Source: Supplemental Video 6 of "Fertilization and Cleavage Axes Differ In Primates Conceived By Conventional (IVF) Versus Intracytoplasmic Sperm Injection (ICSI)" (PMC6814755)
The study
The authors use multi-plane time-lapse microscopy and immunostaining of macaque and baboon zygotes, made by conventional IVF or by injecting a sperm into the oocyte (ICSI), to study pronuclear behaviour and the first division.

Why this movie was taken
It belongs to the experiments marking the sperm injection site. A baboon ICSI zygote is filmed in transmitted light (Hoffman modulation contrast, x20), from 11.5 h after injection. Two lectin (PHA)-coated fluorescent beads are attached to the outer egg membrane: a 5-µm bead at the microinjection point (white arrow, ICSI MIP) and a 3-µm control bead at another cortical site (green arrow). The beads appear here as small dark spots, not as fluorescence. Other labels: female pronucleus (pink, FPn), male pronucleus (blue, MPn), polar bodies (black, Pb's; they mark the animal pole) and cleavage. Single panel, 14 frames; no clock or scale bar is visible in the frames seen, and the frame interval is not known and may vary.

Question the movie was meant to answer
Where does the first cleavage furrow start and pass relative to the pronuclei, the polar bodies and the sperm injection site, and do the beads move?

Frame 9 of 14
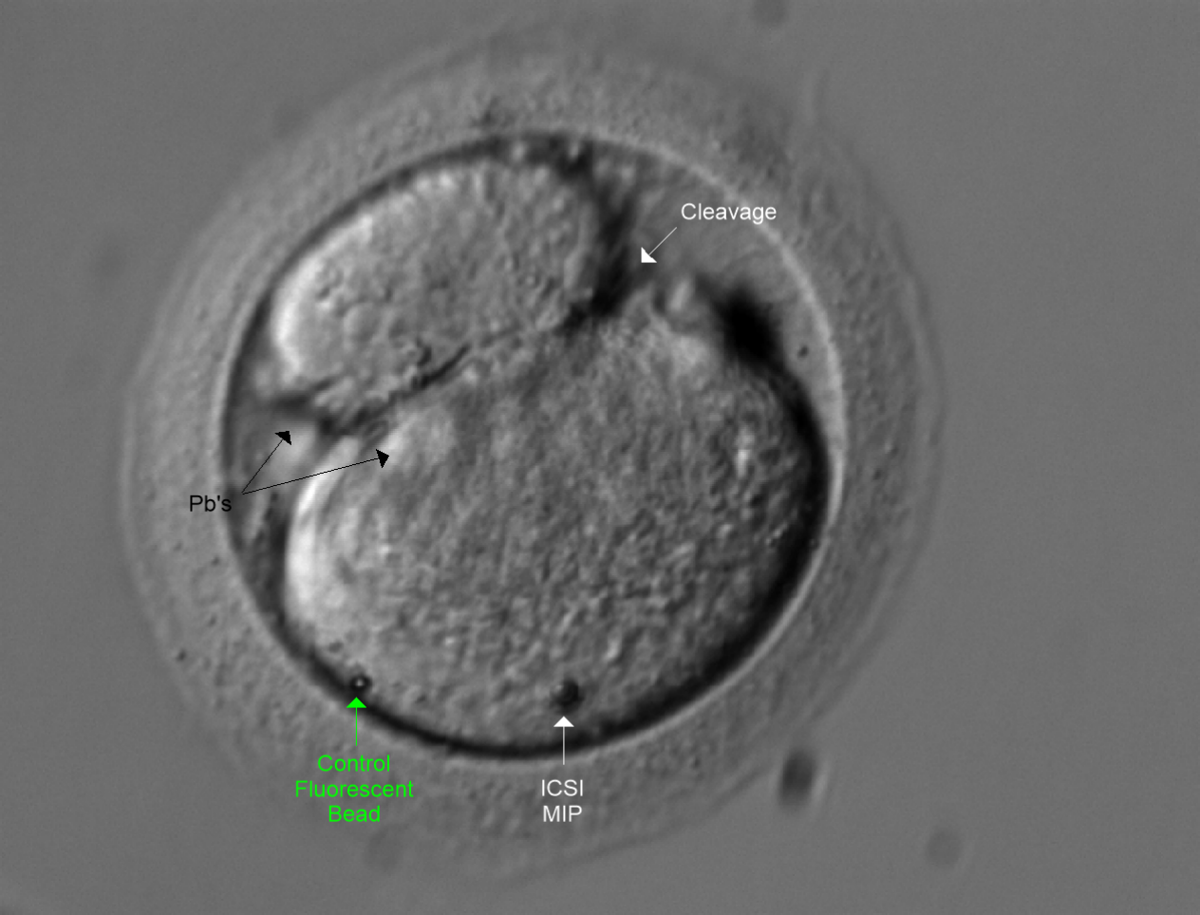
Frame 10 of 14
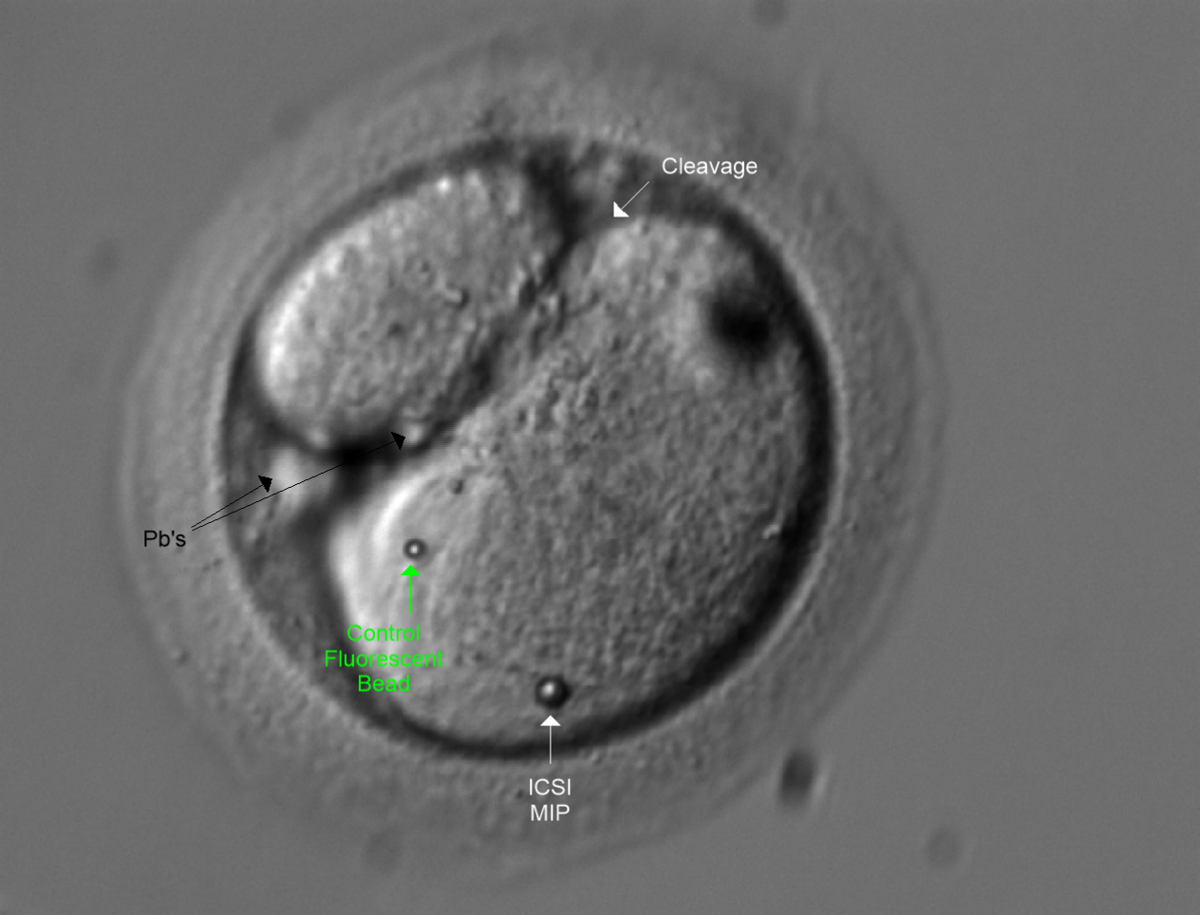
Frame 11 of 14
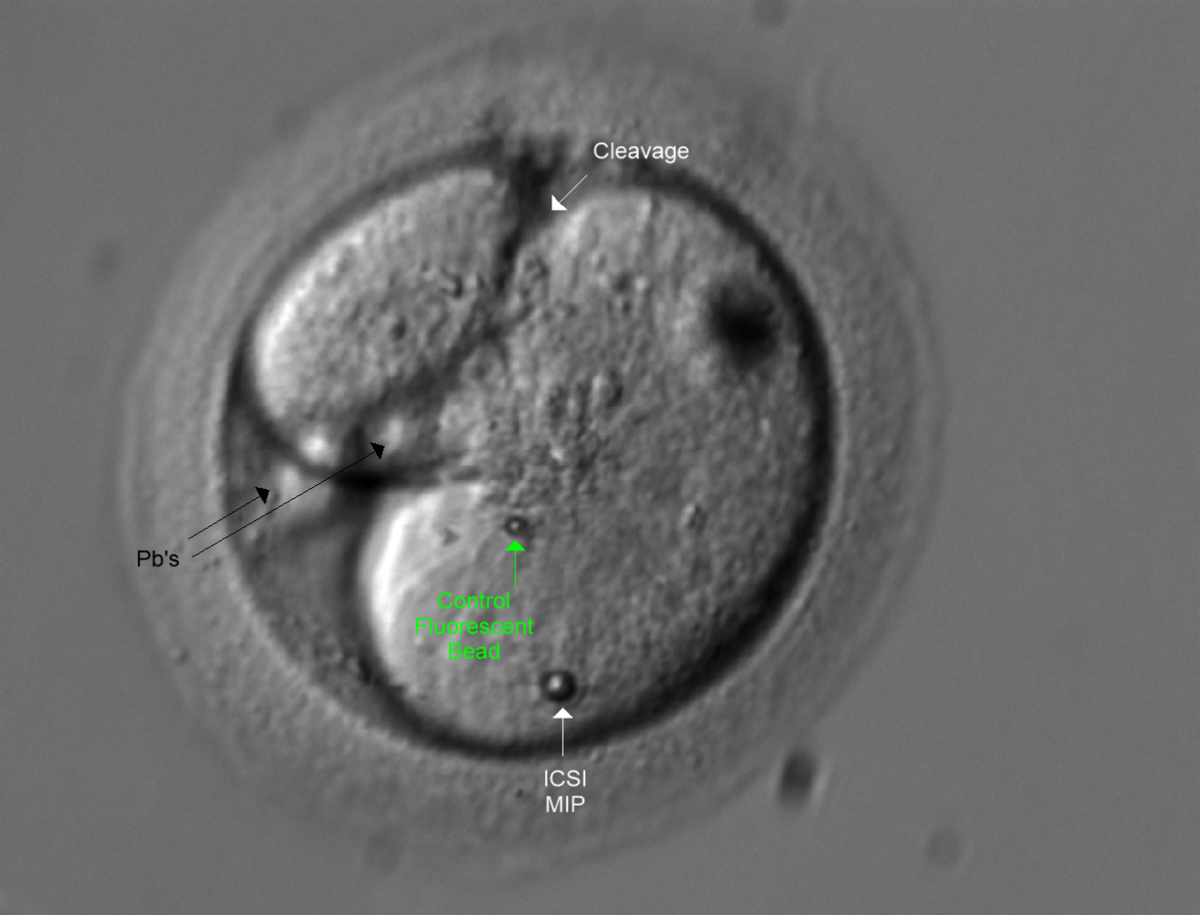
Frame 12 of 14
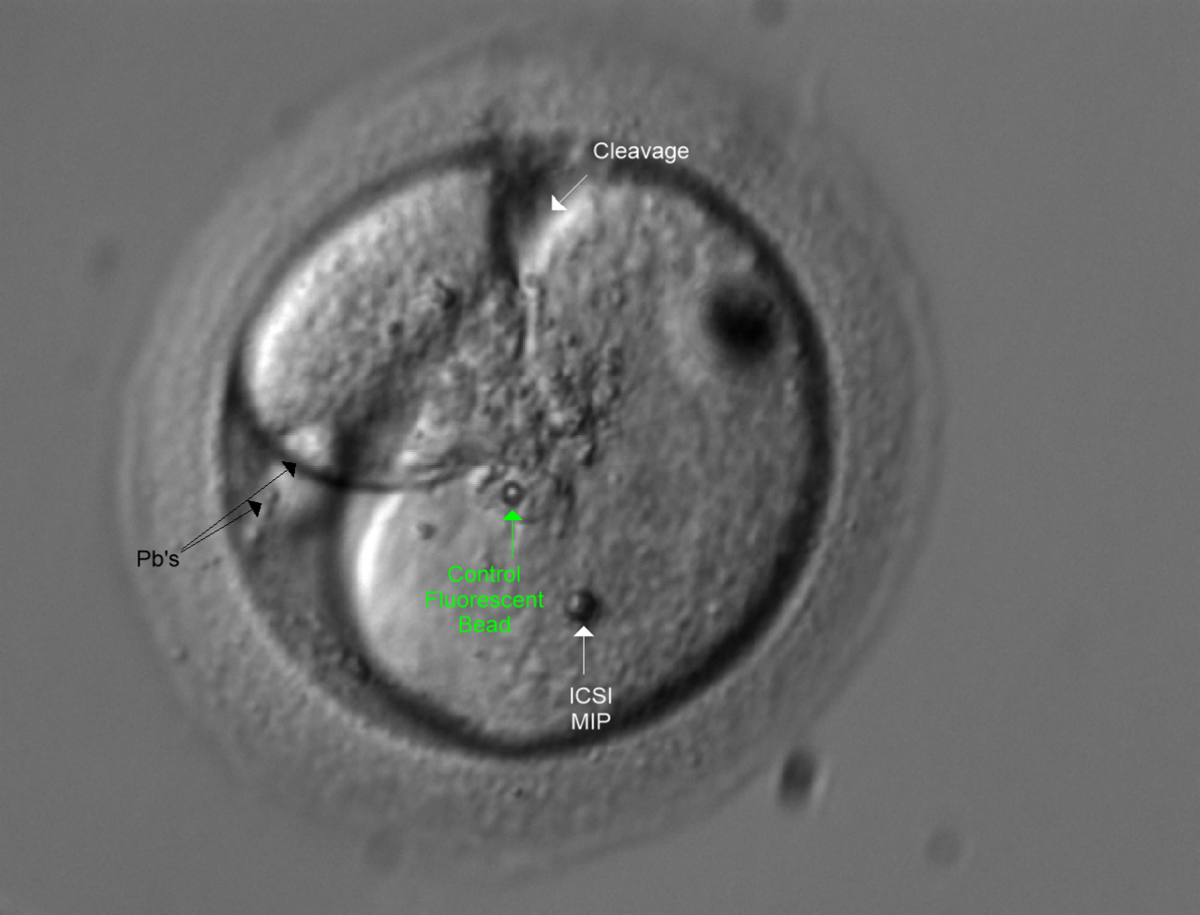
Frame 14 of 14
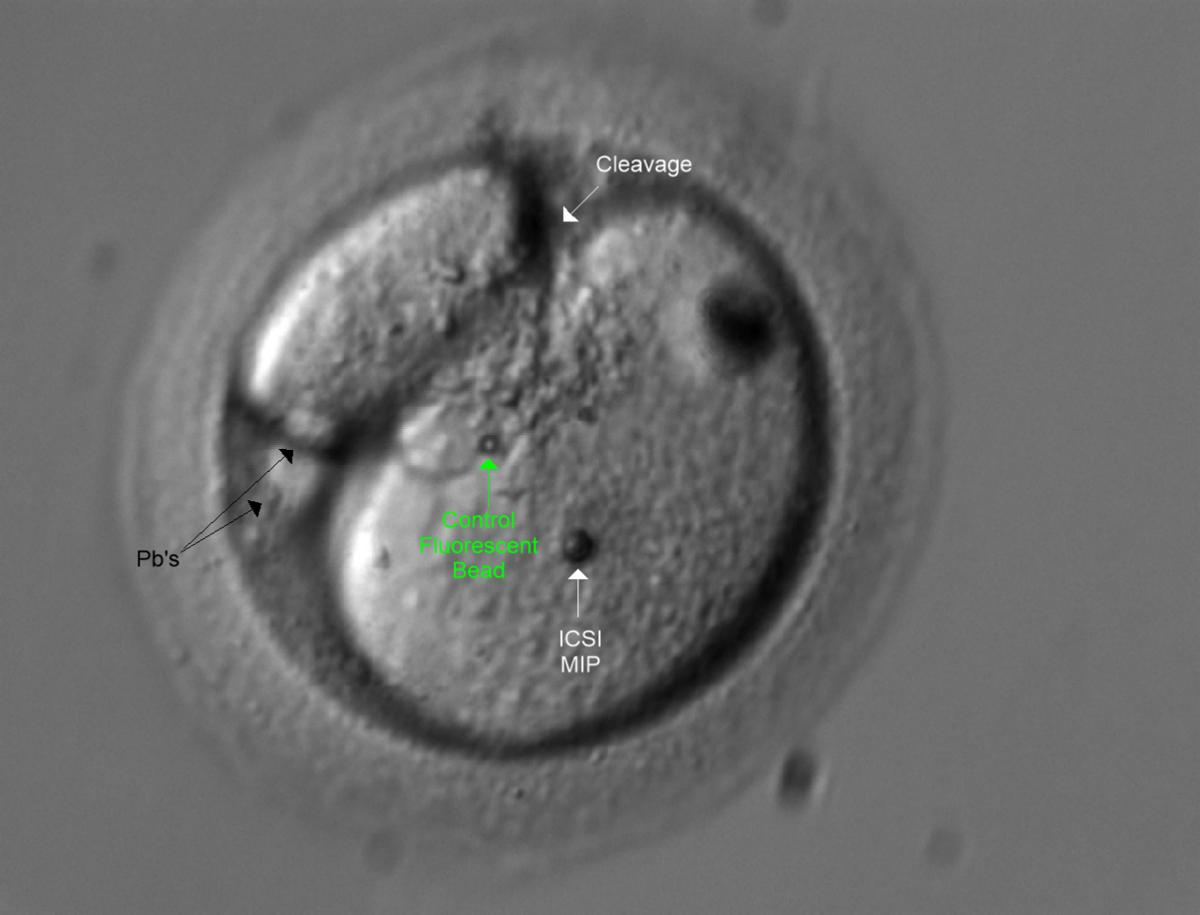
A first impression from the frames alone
Coarse crumpled patch builds up on one lip of the furrow only. Seen: a coarse bumpy texture appears along the border at frame 10, spreads by frames 11-12 and persists at frame 14, with little matching texture on the smaller daughter. Both beads move toward it and stay sharp when it is sharp, which suggests it lies near the surface focal level. Inference: surplus membrane gathered by surface flow would fit, and a one-sided patch would mean the two daughters contribute membrane unequally. Organelles clustering near re-forming nuclei, or fragmenting cortex, could look similar.

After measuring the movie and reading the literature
Rough patch forms where cleavage clefts meet
In one dividing baboon egg a rough-looking patch builds up between the two clefts while surface beads drift toward it; the patch is real, but nothing here shows that it is folded membrane or that it belongs to the larger cell only.

The tests that would settle this finding cannot be run here: there is no membrane, actin, organelle or DNA label, and the hidden face is not seen. What can be said concerns one embryo.

During first cleavage a rough patch does appear between the two clefts, in 5 of 5 frames from 10 to 14. Its texture is 1.6 to 3.1 times one patch of plain cytoplasm in the larger daughter and 1.3 to 2.1 times another. Its area grows to frame 13 and then falls. The zona looks nearly constant from frame 10, so growth from 10 to 13 is unlikely to be refocusing. The view did change around frames 7-9, and the same place was nearly as textured before division, so the onset is insecure. Part of the rising ratio comes from the surrounding cytoplasm becoming smoother.

The first reader's 'one lip only' is not established. The patch lies on the larger daughter's side of an out-of-focus dark border, but the sharp upper cleft runs into its middle, with about equal textured area on both sides. It also exceeds a box in the smaller daughter by only 1.2 to 1.4 times. With overlapping daughters, one projected view cannot say who owns the patch.

The paper's Fig. 4 shows this embryo at 22 h at two focal levels: the bead-level panel B10 has the patch, the other, B5, a smooth border. This favours a near-surface position. Both beads approach, the control bead from 201 to 90 px and the injection-site bead from 315 to 183 px. The authors already attribute bead movement to bulk membrane flow.

Surface roughness gathered where the furrow ends converge is my leading reading, at about 45%, as inference. Tracking was inconclusive: three patch points moved like the control bead at one step, but most did not at others, and only 2 of 6 bead steps were recovered. Granules just under the membrane are a close rival: the grain is near that of ordinary cytoplasm, and Video 5 frame 14 shows a weaker coarse area beside a nucleus. Trapped fragments are possible.

No clear equivalent was seen in 0 of 4 other movies, though most seem focused deeper and do not test it. The nearest paper is the source itself, which pictures the patch without comment. Membrane movement to a furrow in unequal division is known in fly neuroblasts. What is left as new is a description of one patch in one embryo; unequal membrane supply is untested.

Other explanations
(1) Subcortical granules or organelles near a re-forming nucleus or midzone, about 35%. FOR: Video 5 frame 14 has coarse granularity beside the labelled nucleus; grain close to cytoplasm; coarse bumps inside the larger cell in B5. AGAINST: the patch is at bead focus and not seen as such in B5; but a layer just below the membrane would pass that test too.
(2) Small fragments or blebs trapped in the cleft, about 15%. FOR: bubbly material at the top of the furrow in B4 and frame 9; the paper notes fragmentation. AGAINST: no discrete round outlines resolved.
(3) Optical effect of overlapping slopes or a focus change, about 5%. FOR: view changes at frames 7-9; the control box loses texture as the patch gains contrast. AGAINST: zona stable at 10-14 while the patch grows.
Unequal membrane contribution: untested here, and the left/right count and small-daughter box go against a simple one-sided patch.

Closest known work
Nearest: PMC6814755 (source, opened): same embryo, membrane flow to the furrow reported, patch pictured without comment. Left as new: only the description and measurement of that patch in one embryo.
PMC8174105 (opened in passages): in fly neuroblasts, polarized membrane domains move toward the emerging furrow during unequal division. Same: membrane movement to the furrow. Differs: labelled membrane, pre-existing polarity, dispersal rather than a patch.
PMC11092204 (opened in passages): human embryo fragments can be transient bleb-like elaborations of plasma membrane and cytoplasm. Differs: review, no furrow patch.
PMC10331462 (abstract only): polarized apical protrusions in dividing fly neuroblasts.
PMC7156592 (abstract only): unfolding of microvilli or wrinkles named as one model of surface supply, found unnecessary in flattened Dictyostelium.
No paper on such a patch in a primate zygote was found, but the search covers only open papers, by title and abstract.

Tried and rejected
Template tracking for co-movement: inconclusive (2 of 6 bead steps recovered; 3 of 3 patch points bead-like at one step, few at others). Lower-right debris as focus marker and as drift reference: rejected, correlates 1.0 in every frame and is probably optical dust. Absolute texture before versus after division: rejected, frames 1-7 read nearly as high and the view changes at 7-9. Whole-cell texture share as patch detector: rejected alone, Video 7 frame 8 equals main frame 10. Grain size as proof of a distinct coarse material: rejected, widths overlap.

